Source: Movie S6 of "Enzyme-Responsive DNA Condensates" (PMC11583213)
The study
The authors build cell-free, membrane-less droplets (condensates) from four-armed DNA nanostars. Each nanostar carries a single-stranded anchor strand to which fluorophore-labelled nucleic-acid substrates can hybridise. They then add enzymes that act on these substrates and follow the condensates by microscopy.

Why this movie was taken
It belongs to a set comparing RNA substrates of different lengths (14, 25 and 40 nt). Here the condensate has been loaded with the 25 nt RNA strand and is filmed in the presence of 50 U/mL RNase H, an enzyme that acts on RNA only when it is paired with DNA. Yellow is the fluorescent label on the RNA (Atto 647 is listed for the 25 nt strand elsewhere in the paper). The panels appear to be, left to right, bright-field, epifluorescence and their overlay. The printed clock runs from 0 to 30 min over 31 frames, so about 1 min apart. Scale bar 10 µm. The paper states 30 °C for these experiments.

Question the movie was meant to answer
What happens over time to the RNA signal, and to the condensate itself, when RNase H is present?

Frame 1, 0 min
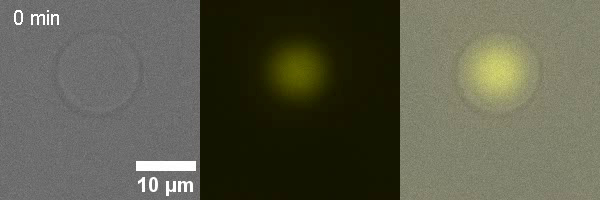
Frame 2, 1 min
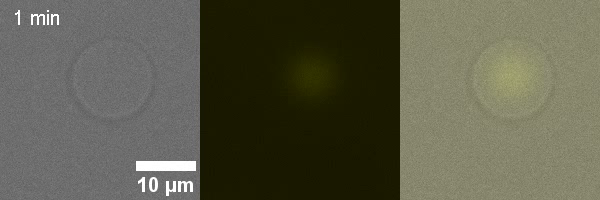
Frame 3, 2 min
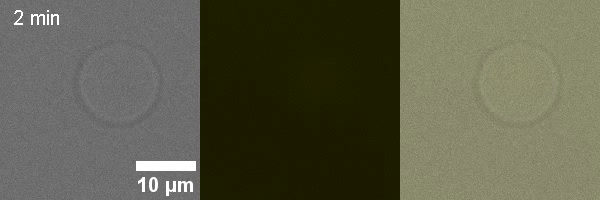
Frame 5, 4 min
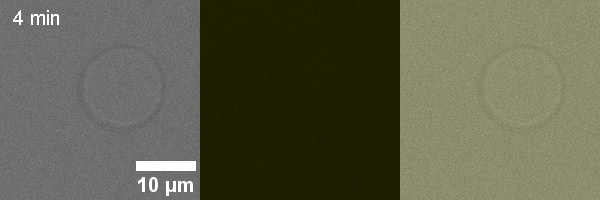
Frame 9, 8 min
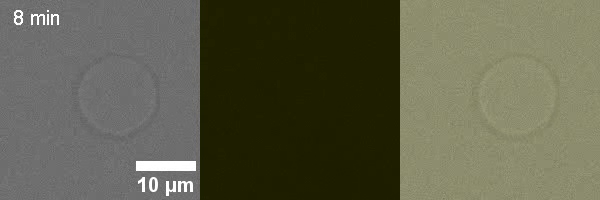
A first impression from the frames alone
The remaining RNA forms a soft central core that dims more than it narrows, suggesting a broad cutting front. Seen: at 0 min the RNA signal falls to half about 4 µm from the centre of a droplet about 7.2 µm in radius. At 1 min it does so near 3.3 µm, while the centre has lost about two thirds of its excess. No sharp boundary and no bright rim is seen. Established: if cutting is much faster than enzyme entry, a sharp shell moves inward; if entry is much faster, the droplet dims uniformly. Inference: this droplet lies between the two. RNase H probably gets deep before it finishes the hybrids near the surface, so penetration and cutting take similar times. The 25 nt strand may therefore sit in a regime where enzyme dose or RNA length could switch the pattern. Summing through depth softens any front, so the breadth is less certain than the core itself.

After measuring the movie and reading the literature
Enzyme erases droplet RNA as a fading core
In one DNA droplet exposed to an RNA-cutting enzyme, the remaining RNA appears as a soft central core that fades more than it narrows, which fits an enzyme that enters and cuts at similar speeds, but a sharper front blurred by poor focus cannot be excluded.

The test that would decide this, an independent measure of blur or a confocal section of the same droplet, cannot be run, so the mechanism stays an inference.

RNase H must enter a DNA droplet before it can cut RNA held there. The pattern of what remains hints at whether entry or cutting is slower. The first reader saw a soft core that dims more than it narrows and inferred that both take similar times.

The observation holds in this one droplet. With a radius of about 7 µm, its signal falls to half at 3.89, 3.45 and 3.39 µm at 0, 1 and 2 min, while the central excess falls from 74 to 23 to 5 grey levels. There is no bright rim or saturation. The last width is soft because the signal is faint.

A soft core appears in 3 of 3 RNase H movies, one droplet each. Dimming exceeds narrowing in the 2 of 2 that could be measured; the 14 nt droplet empties too fast. The loaded droplet without enzyme is much wider (6.7 of 8.2 µm), as are the no-enzyme panels of Fig. S5e. One UDG droplet keeps its width while dimming about fivefold.

I compared models through simulated widefield blur. With blur near that of the loaded control (about 1 µm), slow entry plus first-order cutting fits with rms 0.012, against 0.10 for uniform dimming and 0.06 for a sharp core. Effective enzyme diffusivity is about 0.05 µm2/s in both fitted droplets, within 0.02-0.06 across assumptions. Slowing by binding is a guess.

Several results speak against this reading. If blur was 2.2-2.6 µm, a sharp shrinking core fits about as well or better. Adding enzyme could have shifted focus. The 40 nt droplet narrows steadily over three frames and its loss accelerates, unlike a core fading at fixed width. The model is flexible for so few frames, and on the UDG movie it returns an implausible 16 min lag. I therefore put the intermediate regime at about 55% and a blurred sharp front at about 35%. Slow escape of cut fragments fits worse and is hard to reconcile with fast clearing of the 14 nt strand. Switching by RNA length or dose is untested.

The paper already reports a degradation wave, shows this core in Fig. S5e and maps 40 nt profiles in Fig. S3e. I did not find front width or the entry-cutting balance there. Related work describes sharp strand-uptake fronts (PMC12373509) and enzymes penetrating DNA droplets (PMC10275875). What remains new is a modest quantitative detail of an ordinary reaction-diffusion process.

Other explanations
1) Sharp shrinking core hidden by defocus (about 35%). For: one common blur of 2.2-2.6 µm suffices, fitted radii 4.3, 2.5, 1.4 µm shrink smoothly, a blur floor also explains the stalled width, and S2 fitted sharp radii fall steadily (7.0, 4.9, 3.1, 1.6 at s0 1.8, though that fit is worse than the graded one). Against: the same dye in S4 fitted s0 about 1.0 µm; the no-enzyme panels of Fig. S5e show crisp discs with a similar bright-field ring (by eye). Different droplets and runs, so not decisive. 2) Uniform cutting followed by slow escape of labelled fragments (about 5%): the lowest diffusion mode has fixed width but fits worse (0.026-0.047; S2 0.050), and the 14 nt strand, matching the 3' end of the 25 nt strand, clears within about 1 min from a larger droplet. 3) Uniform digestion seen through a sphere's depth (<2%): rms 0.08-0.10. 4) Incomplete loading (<2%): S4 loads from the rim, leaving a dim centre. 5) Bleaching (<2%): the 0 U/mL curve is flat for 80 min (Fig. S5f).

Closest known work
Nearest, opened: PMC11583213 (source): same droplets and core, called a wave, radial maps for 40 nt; what is left is only the quantified width-versus-dimming and a tentative regime. PMC12373509 (opened, passages): ultrasharp ballistic versus blurry Fickian fronts in DNA condensates; strand uptake rather than enzyme cutting, and a sharp front. PMC10275875 (opened, passages): restriction enzymes penetrate DNA nanostar droplets and make vacuoles; the scaffold itself is cut, and no radial core of substrate appears in the passages read. Not opened, abstract only: PMC9523701 (reaction-diffusion waves in DNA artificial cells with numerical modelling), PMC9794696 (Thiele-modulus theory of dead cores).

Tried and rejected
First ring fits caught the clock text and scale bar; those regions were masked. Single-sphere fits with free concentration gave a 2.5-fold fall in core concentration between frames, but one larger common blur (2.5 µm) with constant concentration also fitted at 1.6% of peak, so the fall is not proven. Strong z-defocus did not rescue the sharp model. I dropped a claim of exponential loss as general: it holds for the main droplet only, since S2 accelerates. Length switching is not supported: one droplet per length, different sizes. Dose dependence was not tested.

